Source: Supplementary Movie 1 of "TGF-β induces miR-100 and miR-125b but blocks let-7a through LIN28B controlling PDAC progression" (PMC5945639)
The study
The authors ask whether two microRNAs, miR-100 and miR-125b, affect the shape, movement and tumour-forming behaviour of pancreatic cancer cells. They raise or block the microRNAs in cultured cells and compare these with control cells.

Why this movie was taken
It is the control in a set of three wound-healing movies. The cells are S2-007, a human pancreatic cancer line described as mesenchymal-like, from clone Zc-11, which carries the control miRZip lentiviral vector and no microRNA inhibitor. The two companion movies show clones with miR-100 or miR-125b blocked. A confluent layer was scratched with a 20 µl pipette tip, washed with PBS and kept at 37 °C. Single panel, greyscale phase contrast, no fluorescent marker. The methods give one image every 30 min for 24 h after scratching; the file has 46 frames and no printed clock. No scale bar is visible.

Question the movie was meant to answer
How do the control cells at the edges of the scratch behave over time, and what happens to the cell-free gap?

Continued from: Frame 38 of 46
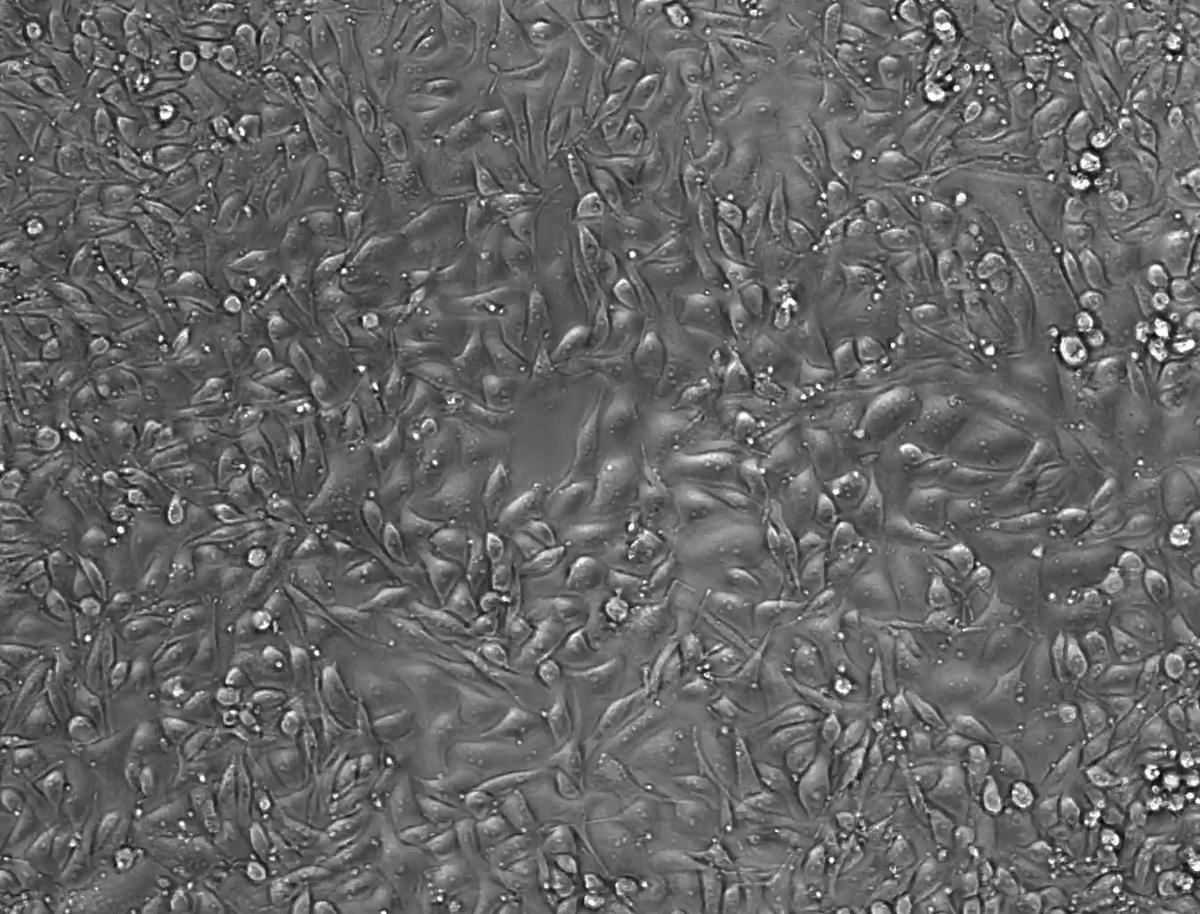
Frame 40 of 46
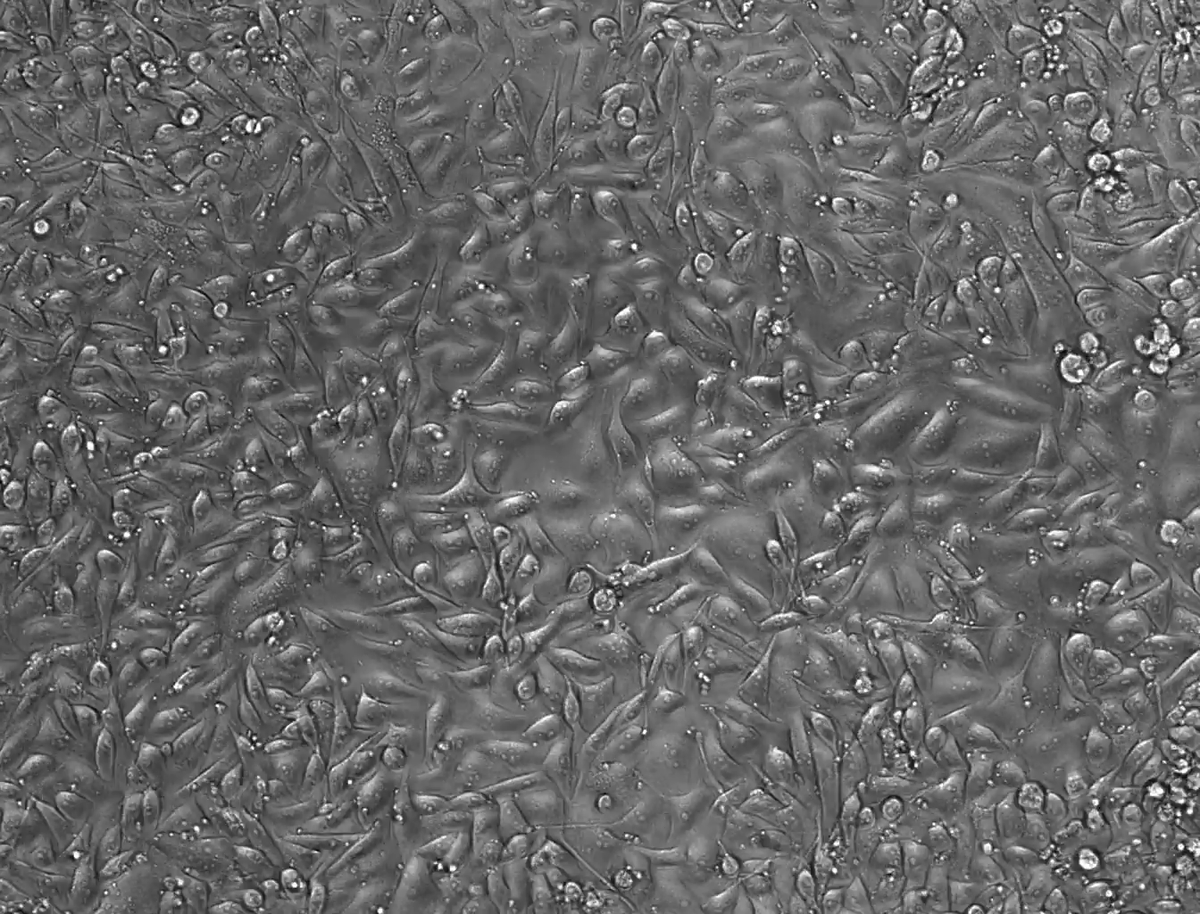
S2-007 cells fill the upper slit and leave the pocket as only a small, smooth patch, so the scratch is now nearly or fully covered. The slit stays mostly smooth for half an hour, then plump cell bodies occupy it. Movement elsewhere in the layer is no greater in that step than in those before it, so this looks like a local filling by cells already lining the slit.

The pocket loses its clear margins in the first half hour as its borders flatten, and broad cells with faint outlines then lie around and below it. Thin lamellae probably cover much of what remains, but phase contrast cannot separate them from bare substrate. At its left edge a cell has become three-pointed with concave sides, which suggests contraction between a few anchored tips. The spindle on the right still lies along the edge, though its body thickens.

Below, the granular clump I called possibly dying disperses into a line of small bodies beside the old edge clump's round cell, which supports death there, although moving debris could look the same. The round cell itself holds its place and has not broken up. Neighbouring cells keep rearranging, so filling the wound has not yet quieted the layer.

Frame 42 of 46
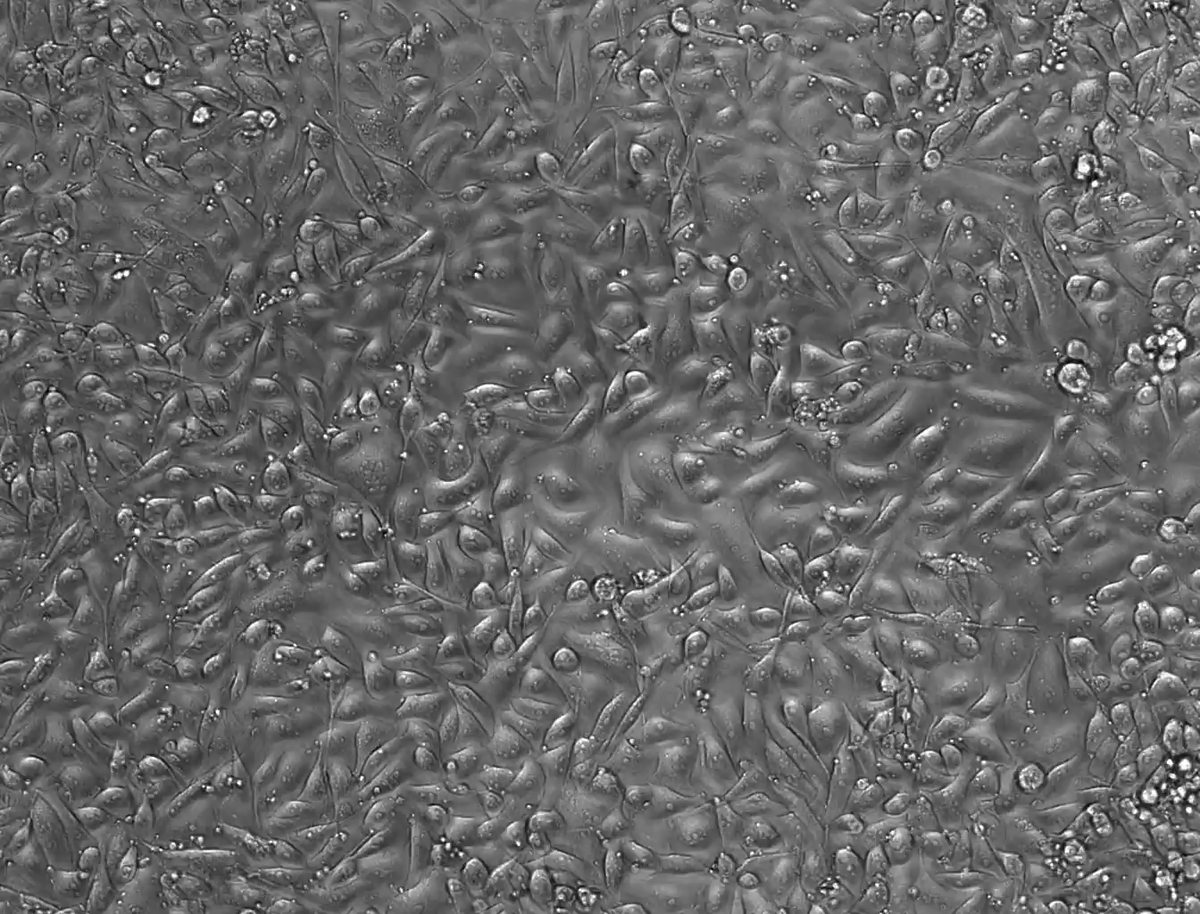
S2-007 cells now appear to cover the last smooth patch by spreading very thin. The patch persists for half an hour, then a broad, flat cell with a visible nucleus lies across it, beside other flat, granular cells. Its gradual appearance fits a thin lamella already reaching over the substrate before the thicker cell body moved in, so some of what looked bare earlier may have been covered. This suggests that spreading finishes a closure made mostly by crawling.

The three-pointed cell loses that form in the first half hour, so its anchored tips did not last. The spindle on the right, which had held its place along the edge, shortens at the same time and can no longer be identified by the end.

The round, granular cell below the former pocket still holds its place without breaking up, while debris beside it shifts. Behind the left front, a broad flat cell also stays put as smaller neighbours rearrange, so cell contact on all sides has not visibly stopped movement.

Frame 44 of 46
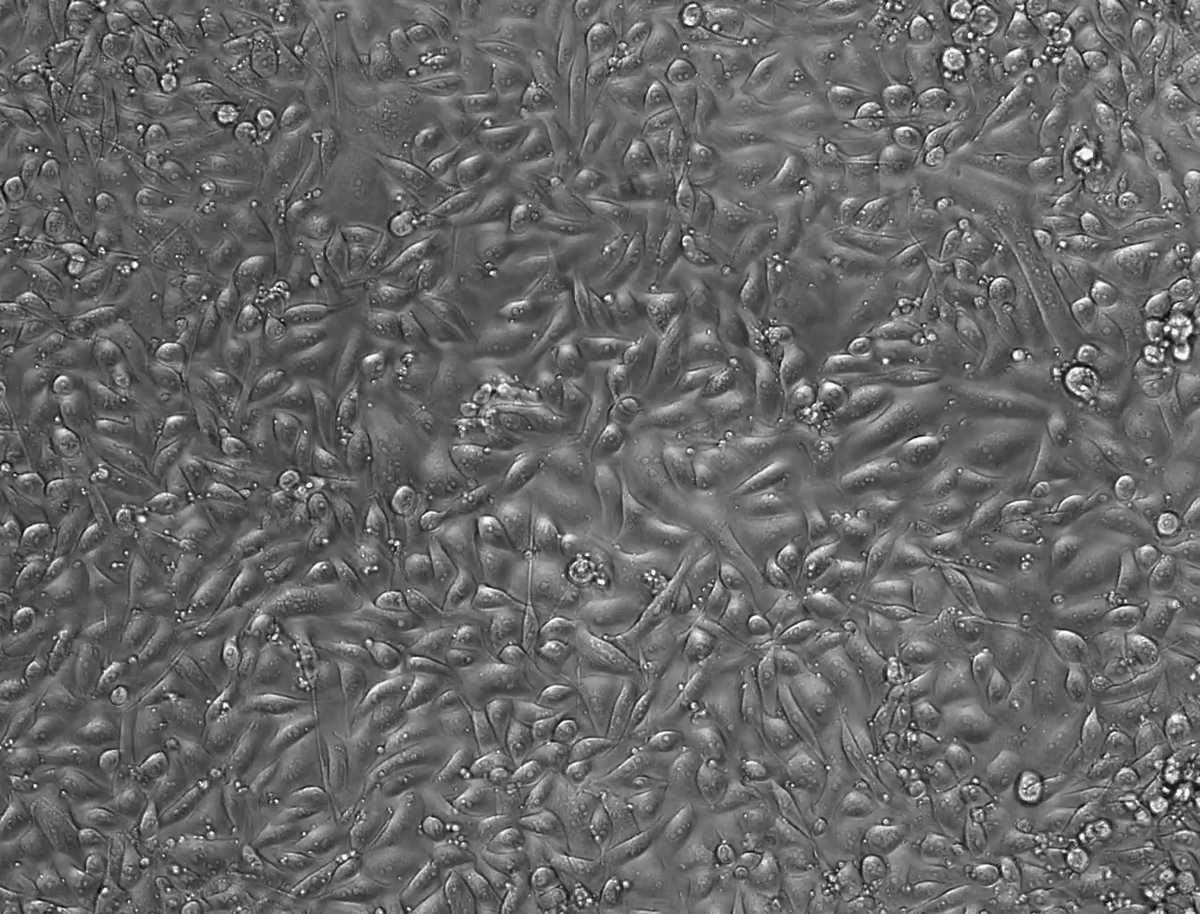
S2-007 cells keep the wound covered and keep trading places inside it, but more slowly than before, so the system has moved from closing a gap to remodelling a crowded layer that is beginning to settle. Successive images now resemble each other more, in the former wound and in both old layers. Contact has not arrested movement, though it may be damping it. The former pocket stays under broad, thin cells and no new hole opens, while plumper neighbours change shape along its edges. This supports spreading rather than tight packing there.

Just below the pocket, a spindle's body narrows and its thin, beaded process lengthens away from it. Probably a tip adhesion holds while the body is pulled away, though active extension could look similar.

Cell loss may accompany coverage. Above the pocket, a round, phase-bright cell appears within half an hour beside a granular clump, then gives way to a larger mass of small bodies. This fits apoptotic blebbing, although gathered debris could mimic it. The round, granular cell below now shifts slightly and has small bodies at its side, making death more likely than before. The broad flat cell behind the left front still stays put.

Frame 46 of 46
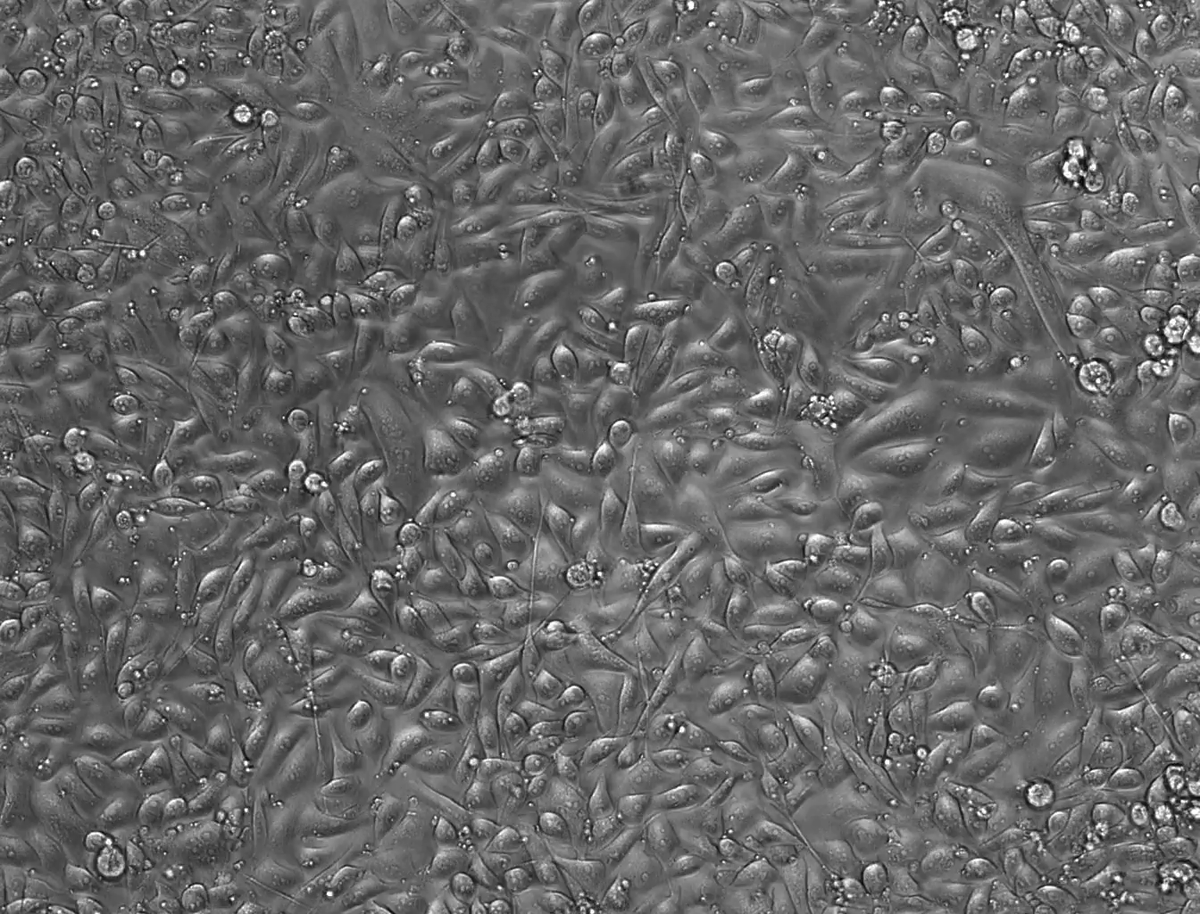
S2-007 cells keep the wound covered and go on rearranging to the end at the same reduced pace as in the last interval, so crowding has slowed their movement without arresting it. Fewer free edges, tighter packing or simply time in culture could each explain the slowing. In the former pocket, outlines of broad cells become easier to see and no hole reopens.

Just below it, the spindle's body moves farther away while the far tip of its process stays fixed, which supports a retained adhesion or neighbour contact over active extension. The process is less clearly beaded than I wrote: one bead drifts off sideways, so it was probably debris. A second cell gains a long process within half an hour while its body barely shifts, so this one probably extended or was uncovered.

The mass above compacts, then leaves round bright bodies and granular material, consistent with dying cells but not proof. The round granular cell holds its place.

This control baseline is near-complete coverage within the recorded day, mainly by loosely coupled crawling, with late spreading. The roles of miR-100 and miR-125b need the companion movies.

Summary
S2-007 control cells close the scratch mainly by crawling inward from both fronts as a loosely coupled population. Probably, actin-driven protrusion, substrate adhesion and contraction power this, but none is labelled. By frame 7 (about 3.5 h), the fronts have broken into projections and the gap has lost about a quarter of its width, the right front gaining more. Some rounded edge cells re-spread and lead; others stay round or fragment, and one cell of a beaded edge clump stays round to the end without migrating. By frame 21 (about 10.5 h), 35–40% of the starting width remains, and local groups surge, stall or retract as leaders change. The fronts first meet at frame 27 (about 14 h). The bridge is not secure: a smooth space within it enlarges until frame 34, then closes. A second bridge by frame 34 (about 18 h) encloses a pocket, which shrinks mainly from below. By frame 42 (about 22 h), broad thin cells appear to cover the last patch. To frame 46 (about 24 h), no hole reopens and cells keep rearranging, more slowly. Division is not clearly resolved and cannot explain the early advance, but it may add cells later. Times assume one lost image at each of three jumps (frames 3–4, 24–25 and 27–28), which would bring the file to 24 h.

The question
This movie answers its own question clearly: control cells at both edges migrate inward, and the gap changes from almost cell-free (frame 1) to much narrower (frame 21), bridged above (frame 28), nearly closed (frame 38) and covered (frame 46). Edge cells elongate, lead short chains and sometimes lie apart from the layer, as expected of a mesenchymal-like line. Three points remain partial: the exact rate, because of likely missing images and no scale bar; the share due to division; and whether the last smooth patches were bare or under thin lamellae. In the companion movies the gap is still open at the last frame, having lost only about 45% of its width with miR-100 blocked and about 40% with miR-125b blocked. That fits a role for both microRNAs in movement, but it is one movie per clone; clonal differences and replicates are not addressed here.

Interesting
First, leadership and contact are both short-lived. The smooth arc and convex margin at frame 21 are soon remodelled, frame 28 has different leading cells, and the first bridge partly reopens (frames 30–34). This could mean weak mechanical coupling with frequent repolarisation. I am fairly sure of the behaviour, not the cause. Tracking labelled nuclei at short intervals, with E-cadherin restored or Rac inhibited, would test it.

Second, broad, flat cells occur among small ones before wounding (frame 1) and later (frames 38 and 46), often holding still while smaller cells move. They could be polyploid, senescent or simply well-spread. Their presence is clear; their identity is a guess. DNA content, senescence markers and lineage tracing would separate these.

Third, cells keep rearranging after coverage but slow down (frames 40–46): matched patches move about a quarter less per image than just before. This suggests weak or delayed contact inhibition of movement, or crowding. I am moderately sure, because coverage was followed only briefly. Longer imaging at several densities, with nuclear tracking, a caspase reporter and EdU, would separate slow arrest, death and division.

